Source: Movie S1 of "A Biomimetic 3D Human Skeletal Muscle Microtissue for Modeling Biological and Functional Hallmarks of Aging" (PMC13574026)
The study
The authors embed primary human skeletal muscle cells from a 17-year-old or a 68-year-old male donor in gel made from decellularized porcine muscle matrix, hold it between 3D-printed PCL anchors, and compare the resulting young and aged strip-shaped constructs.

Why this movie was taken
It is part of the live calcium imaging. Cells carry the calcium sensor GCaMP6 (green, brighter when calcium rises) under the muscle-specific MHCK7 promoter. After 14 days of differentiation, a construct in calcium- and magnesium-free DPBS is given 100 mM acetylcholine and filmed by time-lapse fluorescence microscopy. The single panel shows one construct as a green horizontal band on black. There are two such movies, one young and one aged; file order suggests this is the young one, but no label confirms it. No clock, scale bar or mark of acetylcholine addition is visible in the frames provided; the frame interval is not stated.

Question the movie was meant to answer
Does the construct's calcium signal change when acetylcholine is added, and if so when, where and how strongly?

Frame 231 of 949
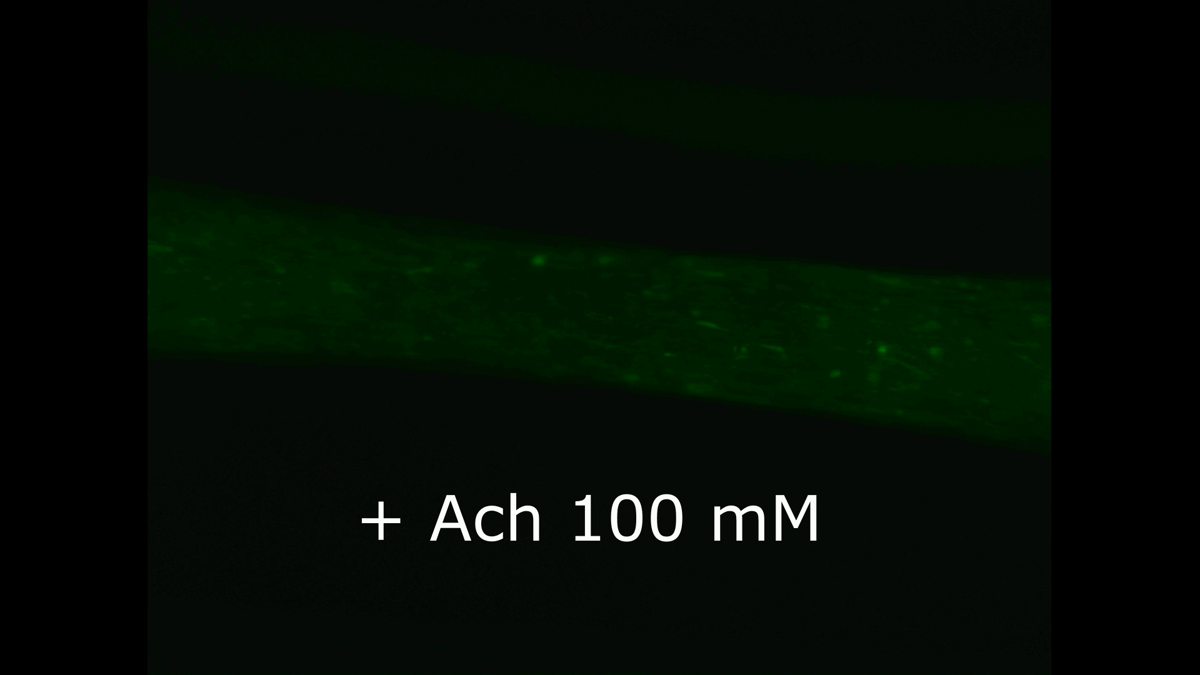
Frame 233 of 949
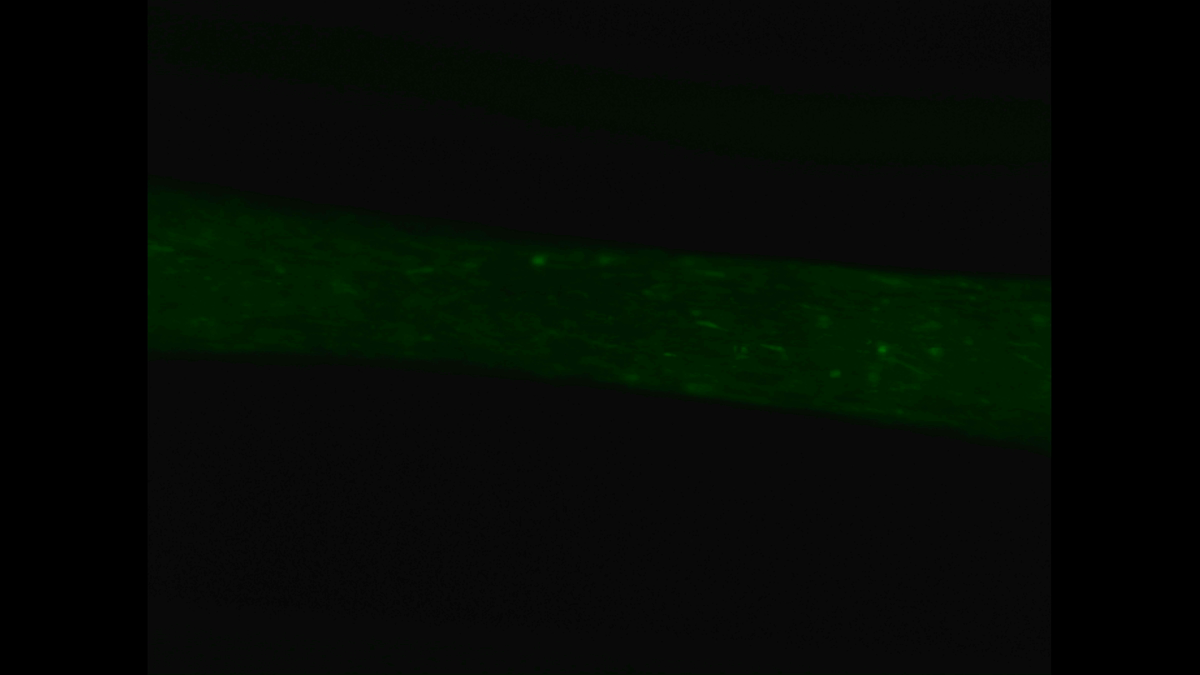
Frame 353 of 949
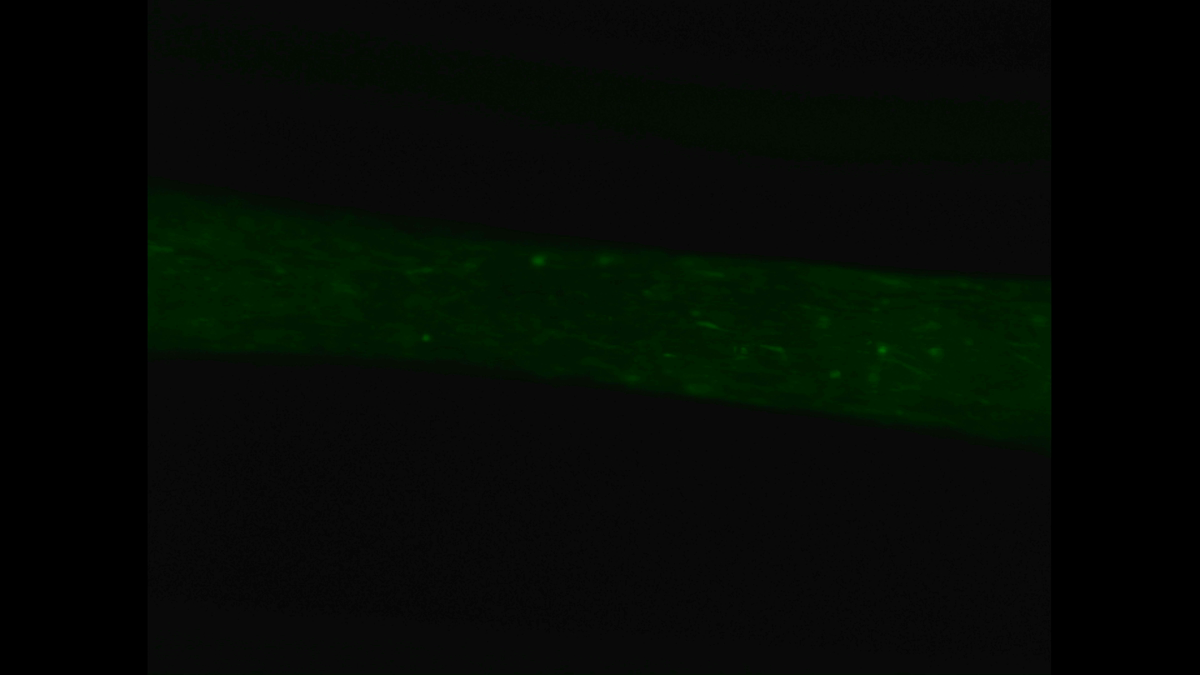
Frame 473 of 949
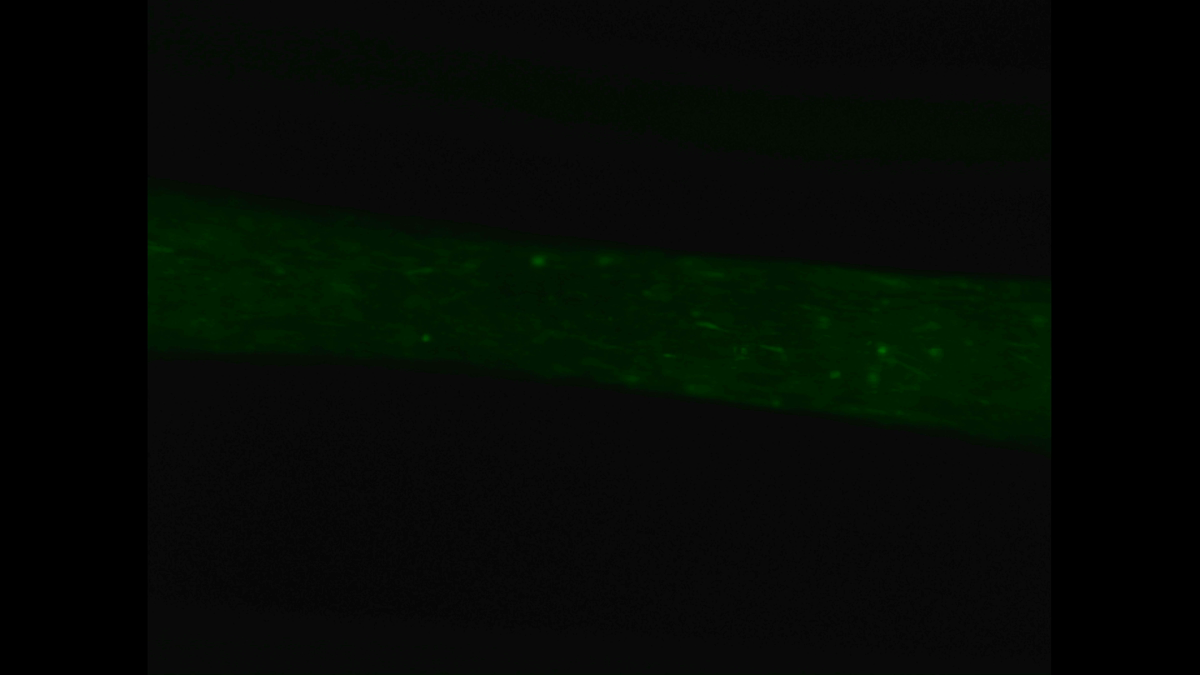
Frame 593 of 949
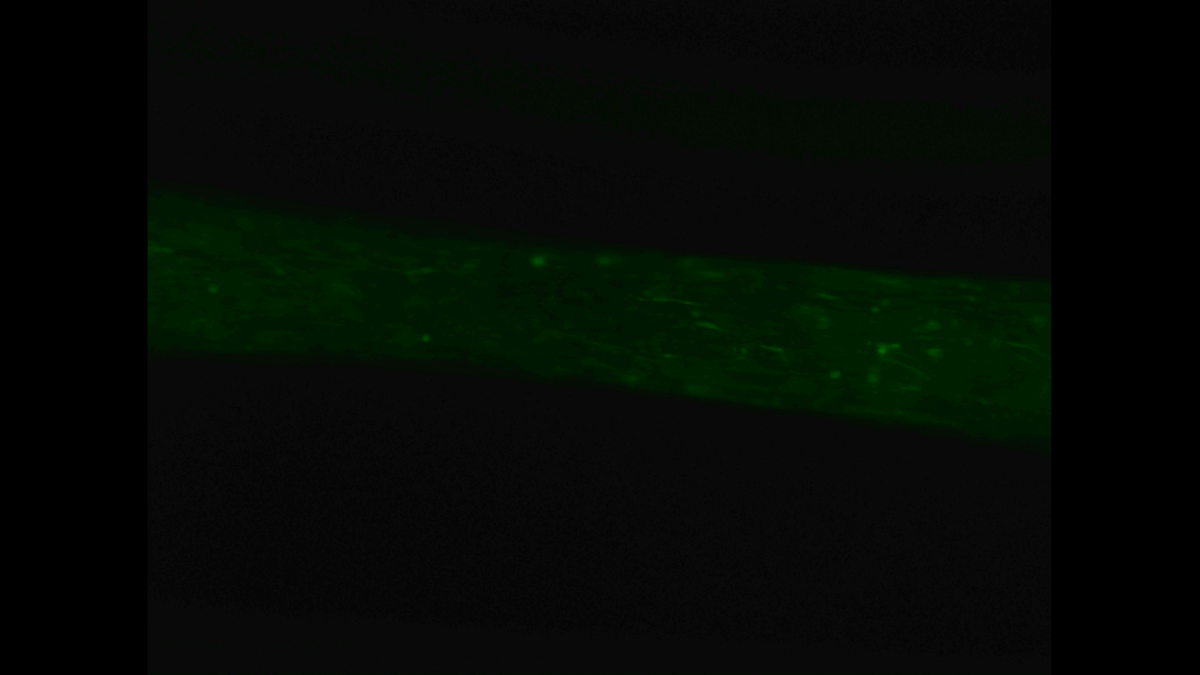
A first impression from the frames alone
One small edge cell switches on and off repeatedly with roughly similar spacing. Seen: the cell is bright at about 293-353, dark at 380-434, bright again at 453-488, weak near 515, and bright at 593-623. It behaves as an on/off oscillator while its neighbours stay still. Three onsets are too few to prove periodicity. Known: store release and reuptake can cycle without much external calcium. Inference: this may be an IP3- or ryanodine-receptor oscillator in a small mononucleate muscle cell. Repeated refilling in a calcium-free bath suggests that little calcium is lost per cycle.

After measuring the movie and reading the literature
One muscle cell flickers before the tissue responds
In one aged-donor muscle strip, one small spot (and two others of 39 active sites) switches its calcium signal up and down before most of the strip slowly lights up after acetylcholine; the signal is real, but it is not clock-like and its cause was not tested.

The cause of this signal was not tested: there are no inhibitors, no visible baseline before acetylcholine, no stain and no clock. What follows is what the pixels show.

The movie is labelled AGED, not young as the file order suggested. After the acetylcholine label appears at frame 161, most active sites stay dim for hundreds of frames and then brighten slowly, many peaking between about 650 and 880. One small spot near the lower edge behaves differently before that.

It is dim until frame 277, climbs to a plateau and switches off by about 375. At 443 it switches on within about four frames to nearly the same height, until about 505. Two short partial flashes follow at 523 and 541. A third rise at about 553 does not end at 623 as first described: it sags and decays only by about 880, alongside the late rise of the strip.

The change is not optical. Patches 20-30 pixels away barely move, sharpness does not follow the spot, drift is about one pixel and smooth, nothing is saturated, and frames are not blended. It is very probably calcium in one cell or one myotube end.

It is not shown to be a clock. Large onsets lie 162 and 108 frames apart; peaks lie 140 and 150 apart. Three events cannot settle it. It is not unique either: 3 of 39 active sites in this strip give three large peaks, and 12 of 39 have an early peak plus a later one, some of them weak. Quiet points pass the two-peak test in 4 of 200 cases. One of the three cyclers was already falling when the label appeared, which speaks against acetylcholine as the sole trigger. In the young strip, which responds almost at once, only one fibre of 45 active sites shows repeated large cycles, and none shows square plateaus. That is too little to claim a feature of both donors.

A store oscillator fits a nominally calcium-free bath; so do bursts of depolarisation, or stress from a very high acetylcholine dose. No chelator is mentioned. Equal height of two plateaus does not measure calcium loss. A small mononucleate cell is unproven: when dim, the spot is elongated along the strip.

The paper's text and caption report region averages and peak times only. Figure 5 could not be opened. The nearest paper opened reports spontaneous transients in the same kind of reporter tissue. What is left as new is small: a few sites in one strip fire long before the average peaks, which bears on how 'delay' is read.

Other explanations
Mechanisms inside the best explanation (none tested):
1. IP3- or ryanodine-receptor store oscillator (first reader), about 35%. For: nominally calcium-free bath. Against: no inhibitor; no chelator mentioned.
2. Spontaneous or ACh-driven depolarisation bursts with ordinary SR release, about 40%. For: spontaneous transients are reported in the same kind of reporter tissue; one site was active at or before the ACh label. Against: no voltage or contraction record.
3. Stress from 100 mM ACh and divalent-free saline, about 20%. For: late sustained rise in most sites. Against: the spot returns fully to baseline twice (frames 391-437 and about 880).
Rivals to a calcium signal:
4. Focus, motion, blending or display artefact, under 4%.
Sub-claims of the first reader:
5. 'Little calcium lost per cycle': not supported. The first two on-off heights are about equal (21), later ones are lower (shoulder 24-27, then 20-23); the sensor is uncalibrated and may be near its ceiling.
6. 'Small mononucleate cell': cannot tell. When dim it is elongated along the strip (sigma about 3.3 by 1.6 px).
7. 'Neighbours stay still': holds at 20-30 px, but not for the strip as a whole.

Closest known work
Nearest opened: PMC7181829, human 3D microtissues with MHCK7-GCaMP6f, spontaneous myotube calcium transients from day 7 and collective responses to 2 mM ACh. Left as new here: plateau-like, repeated switching at single sites before a late strip-wide rise, in a nominally calcium-free bath with 100 mM ACh; seen in one strip.
PMC4337710 (opened): human myobundles, same reporter promoter, spontaneous transients, ACh bolus response (10 mM in text, 100 mM in legend), tubocurarine-sensitive. Differs: Tyrode's solution; no single-cell cycling in the passages read.
PMC7202609 (opened): zone-wise, unsynchronised contraction in human 3D muscle; contraction, not calcium.
PMC4672046 (opened): 100 uM ACh raises calcium in human stem-cell-derived myotubes, 2D, DMEM.
PMC8693863 (opened): calcium pulse in nascent mouse myotubes; one frame per minute, no ACh.
PMC6339936 (opened): human myoblasts, store depletion and store-operated entry; no oscillation in the passages returned.
PMC10376320 (opened): ATP-evoked store calcium in human muscle cultures. It cites Bernareggi 2015 on ACh receptor openings and calcium 'spiking' in mouse myotubes: title seen only, not read.

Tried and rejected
Focus change: sharpness correlation 0.10, width stable. Drift: about 1 px, smooth. Shared brightness: neighbours flat. Frame interpolation: noise independent. Saturation: maximum 76 of 255. Title-card steps match no event of the spot. Periodicity: onset intervals 162 and 108, although smoothed peak intervals 140 and 150 are close; undecidable with three events. Uniqueness: rejected, 3 of 39 sites cycle. Chance detection: 4 of 200 (aged) and 6 of 200 (young) quiet points pass the two-peak rule; in the young movie 6 of 45 active sites pass it, an excess too small to lean on. No real-time calibration was made: the movie has no clock. Earlier wording that repetitive firing is a feature of both donors is withdrawn; the young evidence is one fibre with large cycles. Ten literature searches found no report of this exact pattern; they match titles and abstracts only.

